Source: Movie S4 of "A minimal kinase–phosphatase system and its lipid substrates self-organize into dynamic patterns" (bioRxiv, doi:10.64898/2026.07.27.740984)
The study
The authors purify two Legionella pneumophila enzymes, the phosphatidylinositol (PI) 3-kinase MavQ and the PI 3-phosphatase SidP, and study their behaviour on artificial membranes. No cells are present: a flat supported lipid bilayer (95% DOPC, 5% PI, plus 0.01% of a labelled lipid, ATTO 647N PE) sits on a coverslip under buffer containing the proteins.

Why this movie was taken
It is a control for effects of the imaging light. Both chambers contain 10 nM MavQ (25% of it tagged with mEGFP) and 1 µM SidP; ATP was added before the start. Orange shows mEGFP-MavQ fluorescence on the membrane, by spinning disk confocal microscopy. Left panel: imaged every 2 min for 180 min. Right panel: a chamber kept dark for the first 180 min, then imaged. Black panels reading "No illumination" mark times when that chamber was not imaged; they are not data. The printed clock runs from 0 to 190 min. Scale bars 50 µm.

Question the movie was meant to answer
Does repeated illumination during imaging affect how MavQ is distributed on the membrane?

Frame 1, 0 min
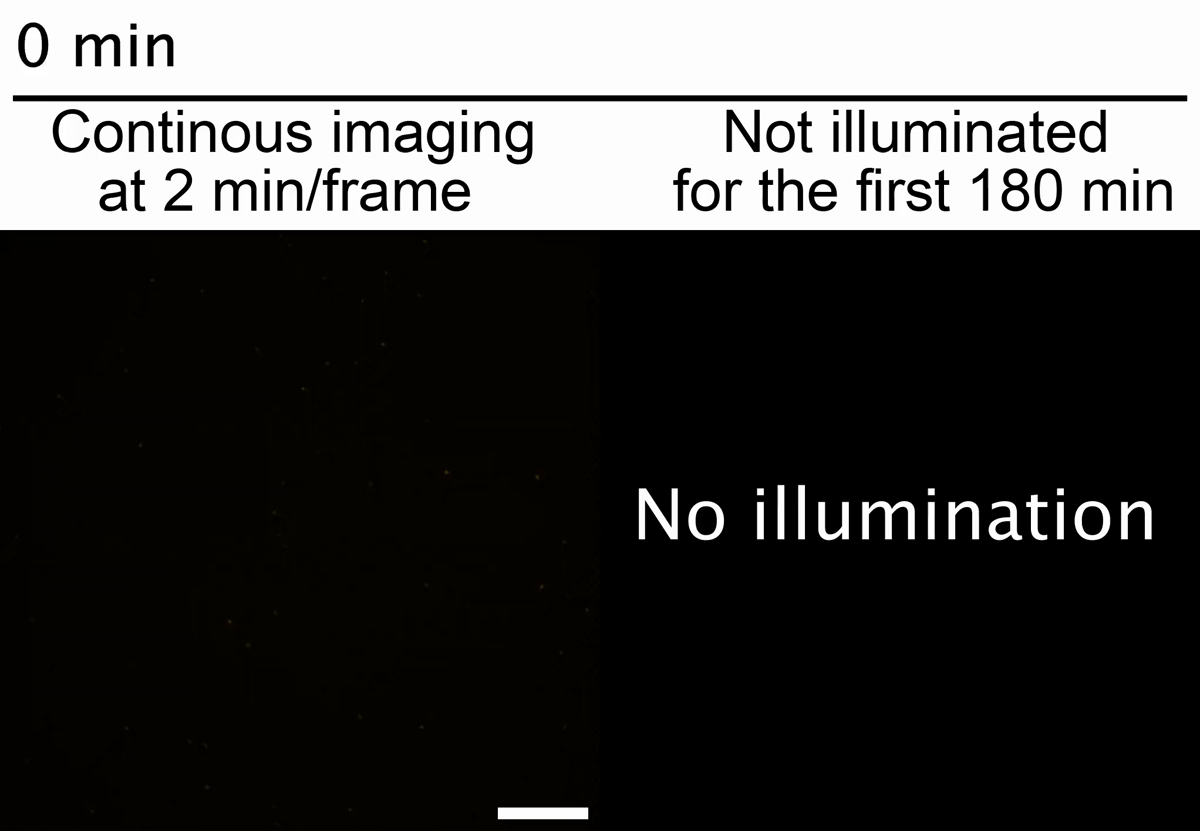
The system is a minimal lipid cycle rebuilt from two *Legionella* effectors. MavQ uses ATP to phosphorylate the 3-position of PI, making PI3P, and SidP removes that phosphate and regenerates PI. The fluid bilayer supplies the substrate and lets lipids and bound proteins diffuse laterally, while the buffer holds a pool of enzyme that can exchange with it. In earlier work in cells, MavQ was found to be drawn to membranes carrying its own product and to form travelling waves with SidP. Such positive feedback, opposed by a phosphatase, can in principle pattern an initially uniform membrane. The experiment asks whether any pattern here belongs to the enzymes or is altered by light, for instance through bleaching, lipid oxidation or protein photodamage.

At 0 min little MavQ is on the membrane: the illuminated chamber is almost uniformly dark, with only sparse, scattered puncta of mEGFP-MavQ signal. Those puncta could be small protein clusters, bilayer defects or debris, and one frame cannot tell whether they will seed recruitment. PI3P is probably still scarce, with SidP in 100-fold molar excess holding it down, but no probe reports it directly. The unilluminated chamber should start from the same mixture, though it offers no data yet.

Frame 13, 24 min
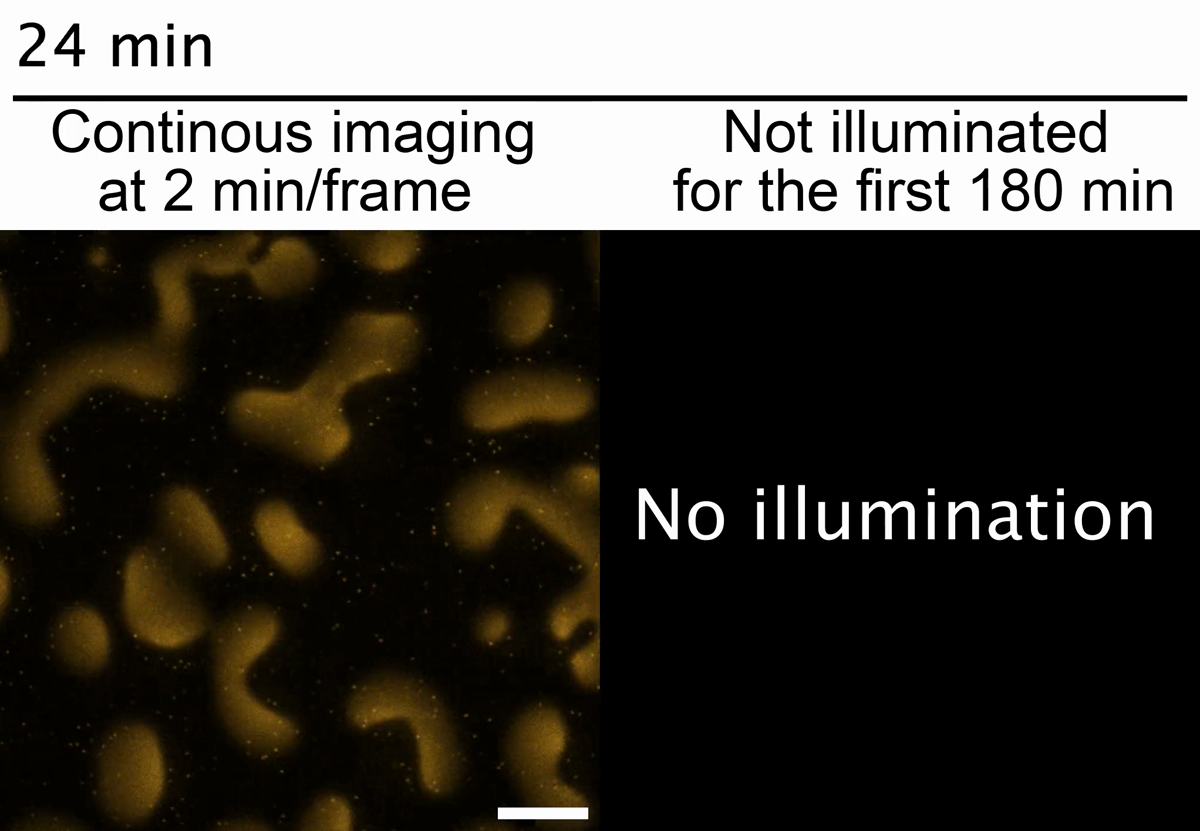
MavQ has broken the uniform membrane into moving domains, as expected if its binding reinforces itself through PI3P that SidP keeps removing. Puncta become about tenfold denser by 4 min. At 2 min a faint MavQ halo surrounds one punctum, and by 4 min that spot lies within the brightest part of a patch roughly 100 µm across, so it may have seeded the patch; most puncta seed nothing visible.

By 6 min MavQ has left the middle of that patch, over roughly 110 by 200 µm, and now occupies a surrounding rim, sharp on its inner side and diffuse outside. This looks like a recruitment wave spreading outward with clearing behind it. The rim gives way to separate patches by 8–10 min, which about double in signal by 16 min.

The domains then keep turning over. One long band advances 20–24 µm between 12 and 16 min toward its diffuse side, leaving a sharp rear, and is replaced by fragments at 20 min. Others become notched or curved by 24 min. MavQ probably loads gradually at the front, while PI3P loss releases it abruptly behind. Whether light contributes remains untested until the dark chamber is imaged.

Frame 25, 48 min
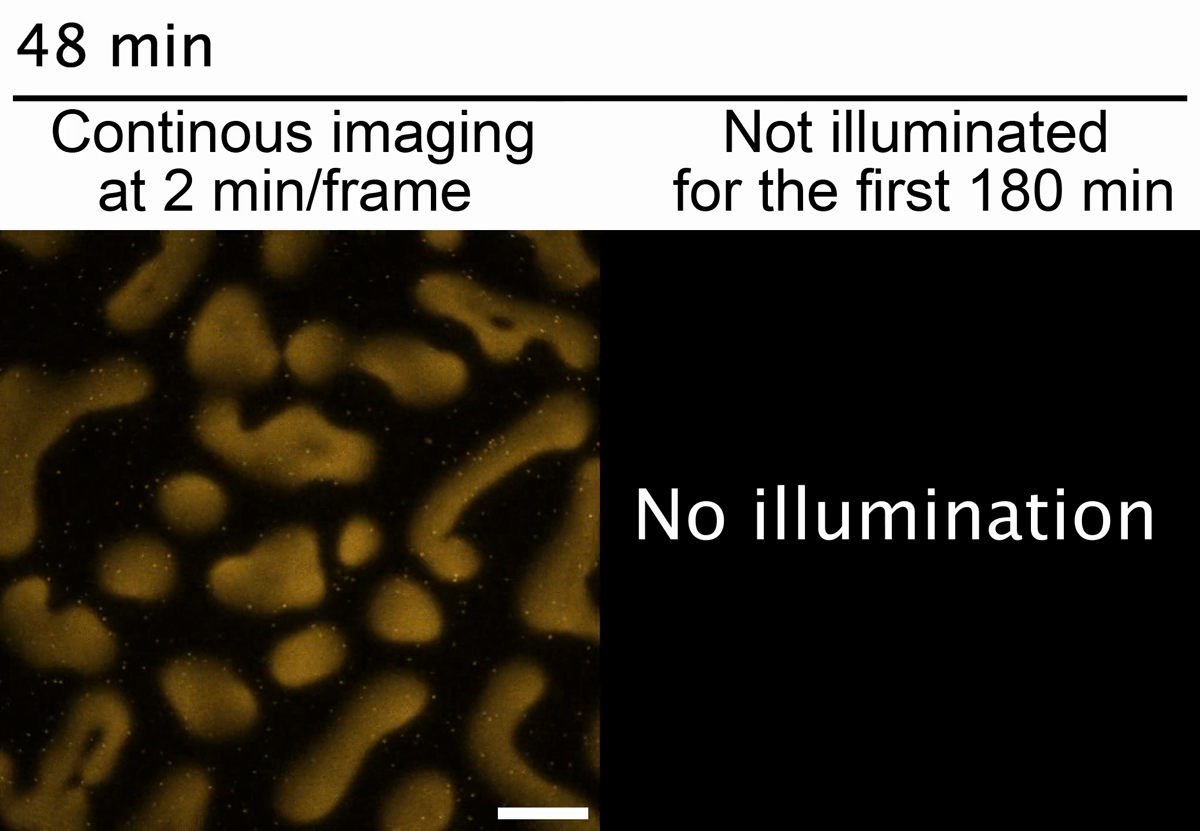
The MavQ–SidP cycle stays far from equilibrium. MavQ domains keep growing, joining and breaking instead of coarsening into ever fewer, larger islands, and the membrane they occupy rises from about a quarter to nearly two-fifths by 48 min. One domain can be followed from a compact patch at 28–30 min to a hook at 32 min, which joins a neighbouring oval at 34 min and stretches into a long diagonal band by 40 min. It carries an internal slit at 44–46 min and ends in a hook at 48 min. Other domains form narrow bridges or contain small MavQ-poor holes at 36–44 min, and much of this network is separate islands again by 48 min.

Merging arms could enclose some of these holes, but MavQ may also be lost locally within established domains. SidP removing PI3P faster than MavQ replaces it would do this, as would local PI depletion; neither is measured here. Domain brightness holds up or rises slightly, so cumulative bleaching is not evident, perhaps helped by exchange with unbleached MavQ in the buffer. Any other effect of light awaits the dark chamber.

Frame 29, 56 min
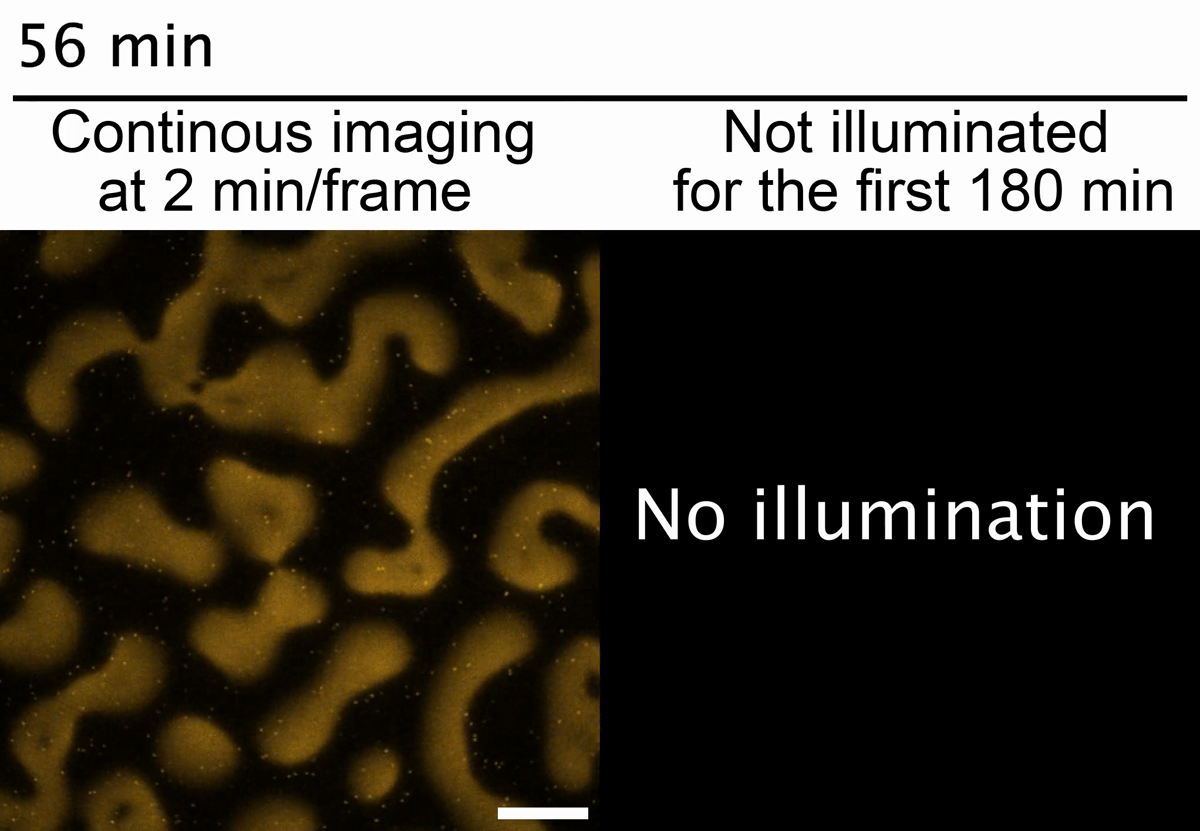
MavQ domains now lose protein from their own interiors, which favours local loss over enclosure by merging arms as the source of at least some holes. Between 48 and 50 min a solid central island opens a sharp-edged hole roughly 15–20 µm across, its neighbour gains a small pit, and a nearby oval is cut into a hook. Probably PI3P falls below the level that sustains MavQ binding there, and SidP activity then spreads the clearing, though neither is measured.

Loss is quickly offset by recruitment. By 52 min the hole is gone, the pitted island has joined the end of the long diagonal band, and two other domains have fused into an hourglass. By 56 min narrow necks form at both junctions. The diagonal band and lower crescent meanwhile persist, shifting only modestly, so turnover is uneven across the membrane. Domain brightness is roughly maintained.

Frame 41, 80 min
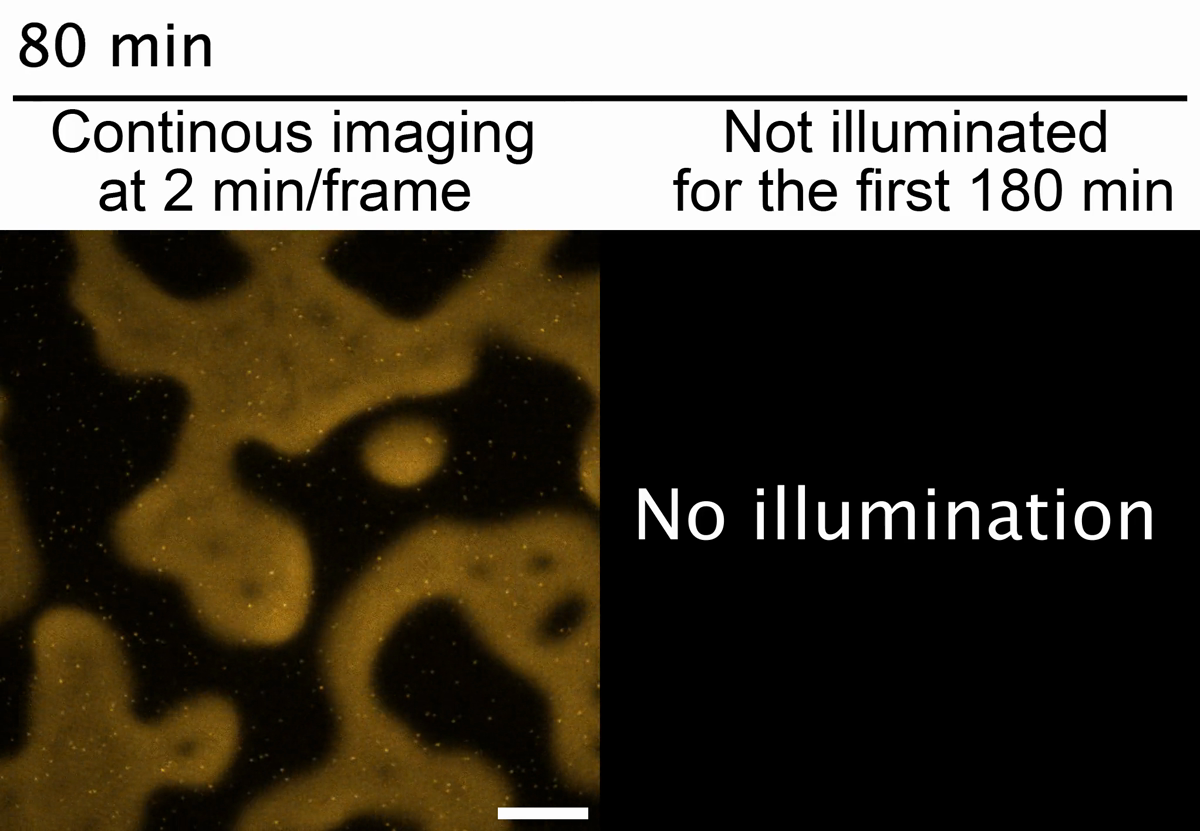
MavQ domains now coarsen: many separate islands and bands become a few broad, connected territories separated by wider MavQ-poor gaps. Domains in the field fall from about 18 to 6 while coverage rises only from about 42% to 53%, and their edges move at roughly 1.3 µm/min by 80 min, against 2.3 at 56. The upper domains join the diagonal band by 64 min, and the resulting sheet fuses with the central domain between 76 and 80 min.

Local clearing continues, but recruitment usually wins. The upper sheet is riddled with holes at 72 min, yet these are shallow at 76 and nearly gone at 80. MavQ rebinding, helped by PI3P diffusing in from the surrounding domain, probably heals them; larger openings in the lower-right arch persist longer. The end of the diagonal band pinches off by 60 min and survives as a compact island, so not every small domain is absorbed.

Competition for a limited MavQ pool could favour coarsening, as could gradual changes in lipids, ATP or enzyme activity. Light-driven change also remains possible until the dark chamber is seen.

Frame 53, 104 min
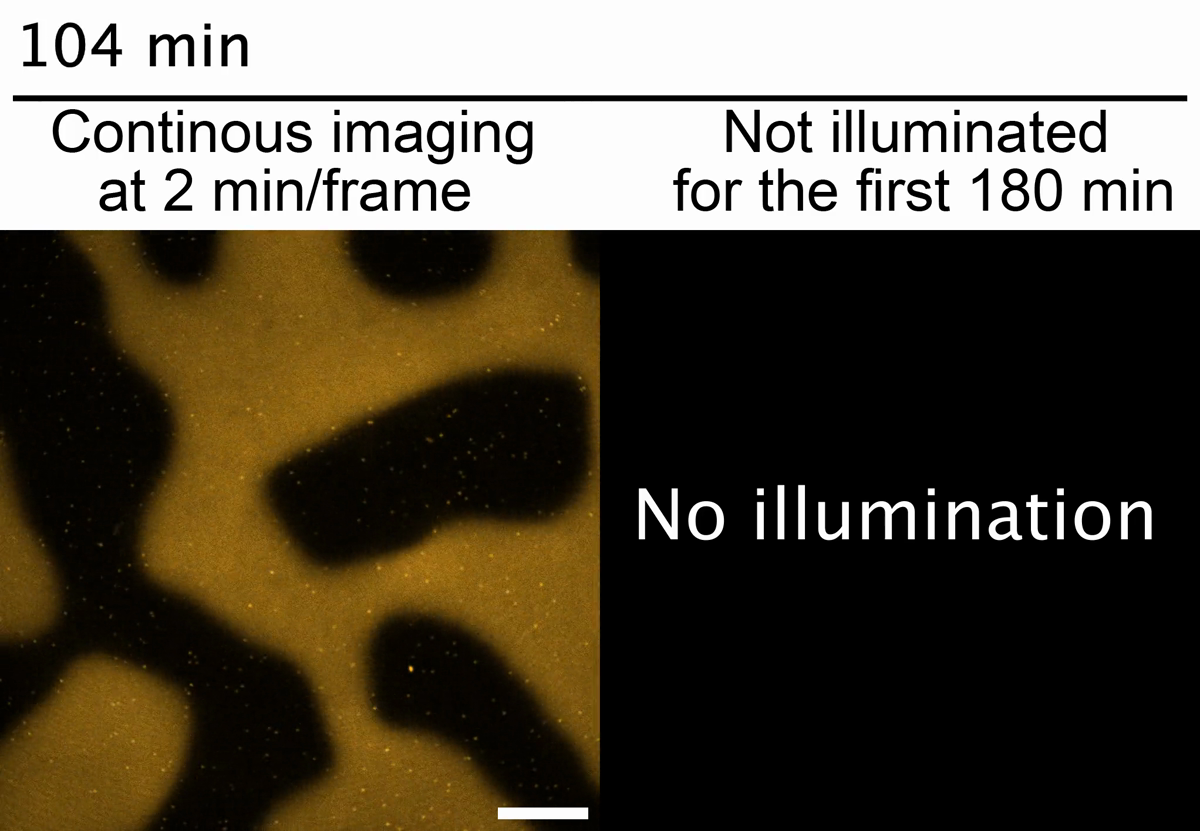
MavQ domains shift from patchy turnover to smooth-edged coarsening, with recruitment now prevailing over local clearing. The compact island that had survived on its own joins the upper sheet by 84 min and is absorbed, leaving a bulge with a MavQ-rich margin that flattens by 96–100 min. The openings in the arch close by 84 min. A pit below the arch briefly deepens at 84 min, is healing at 86 and has closed by 88, apparently the last local clearing. By 92 min the central domain bridges to the arch, and this neck widens through 104, so MavQ-poor membrane now lies partly as gaps within a connected MavQ territory.

Bulges retract, bays fill and the lower-left domain loses its side lobe to become an oval. This resembles a boundary with effective line tension. Probably PI3P diffuses out of convex edges faster than MavQ can renew it, while concave edges are supplied from several sides. Edges slow steadily, from about 1.3 to 0.4 µm/min, suggesting that production and removal draw nearer balance. Coverage stays near 52%, yet MavQ signal inside the domains rises by about a third, so MavQ becomes denser rather than more widespread. The supply of MavQ is therefore not yet exhausted.

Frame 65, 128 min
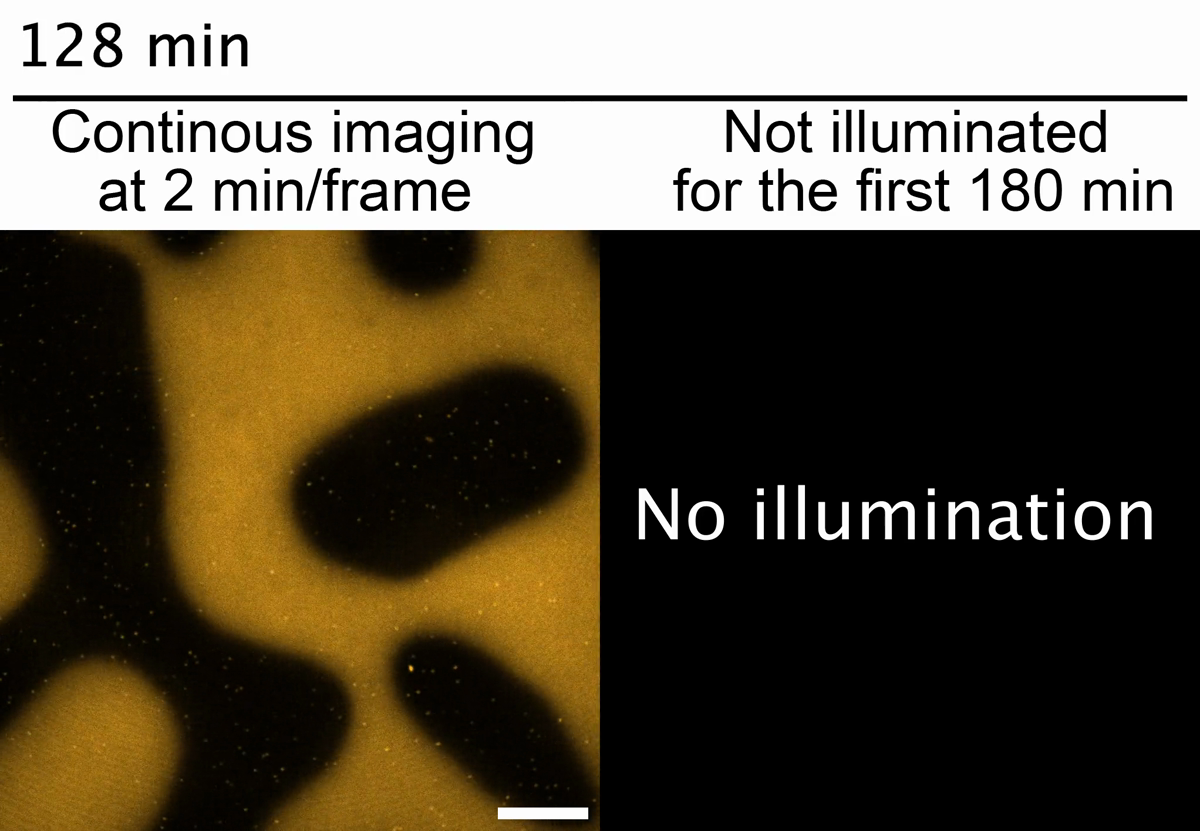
The MavQ–SidP system continues to round off its boundaries, now with little net change in the membrane MavQ covers. MavQ recruitment pinches the large enclosed gap into a waist by 108–112 min, but never bridges it. The waist fades from 116 min, leaving a smooth capsule by 128. This fits curvature-dependent supply and loss of PI3P at the edge, and shows that local fluctuations still arise before they relax.

The left margin of the main territory also straightens, while MavQ withdraws near its upper-left arm and the gap beside the lower neck narrows. The two smaller domains to the left shrink slightly as the main territory brightens modestly. They may be losing a competition for MavQ, though field edges hide their full extent. A bright punctum stays put as a gap edge approaches it, favouring boundary movement by local binding and release over membrane drift. Bleaching still does not dominate, but other light effects remain untested.

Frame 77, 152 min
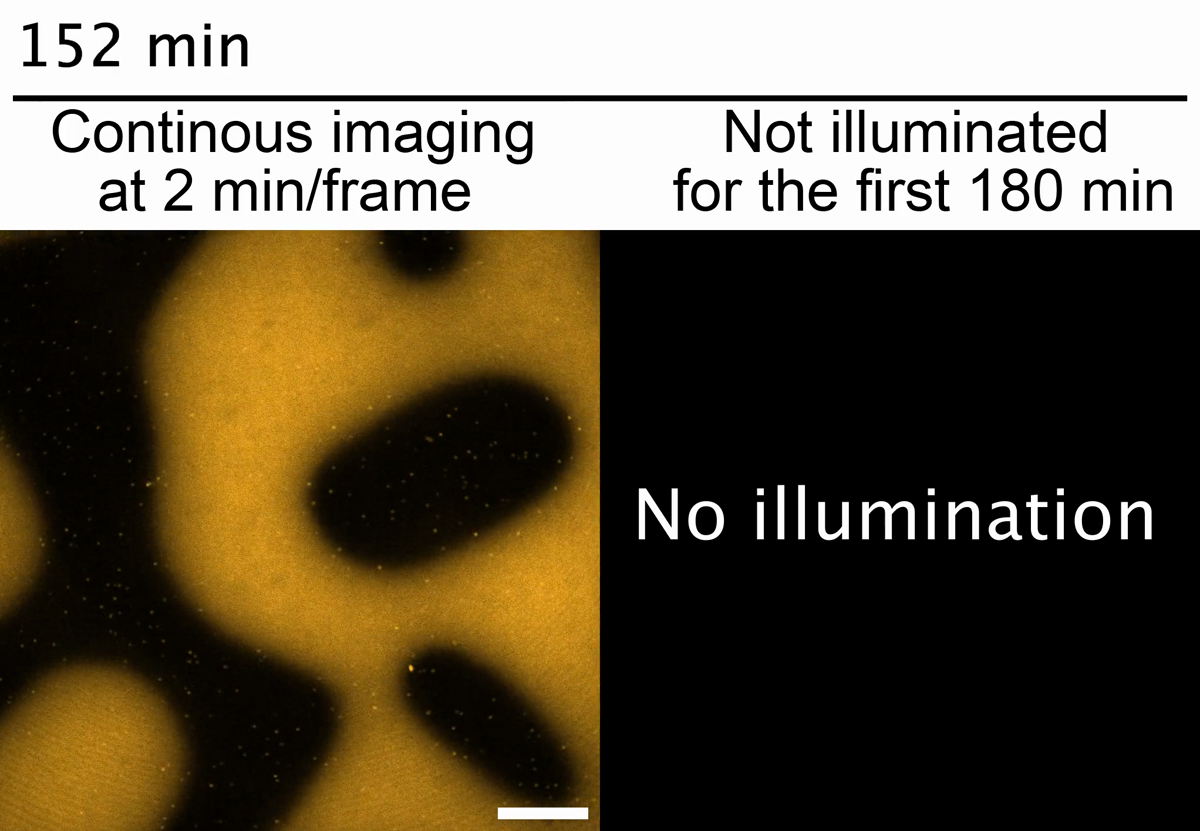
MavQ recruitment now slowly fills the enclosed gaps while exposed convex edges lose protein, the pairing expected if boundary curvature sets the balance between PI3P supply and loss. The last of the upper-left arm withdraws by 136 min, joining the small gap behind it to the outer MavQ-poor membrane, and the corner left behind rounds back. Meanwhile the capsule-shaped gap loses about 18 µm of its length but only about 5 µm of its width over 24 min, so MavQ fills it mainly from its strongly curved ends. The upper gap contracts, and the lower gap shortens as the neck beside it widens. Overall the edges creep at only about 0.2 µm/min.

MavQ becomes densest in the broad left interior and stays sparser in narrow strips between gaps, probably because PI3P there lies close to sinks on both sides. Domain edges broaden by about a third, with puncta still crisp, so this is not defocus; MavQ probably takes intermediate densities over a wider zone. The two smaller domains barely change after 136 min, which weakens my suggestion that they are losing a competition. No new holes open, and bleaching still does not dominate.

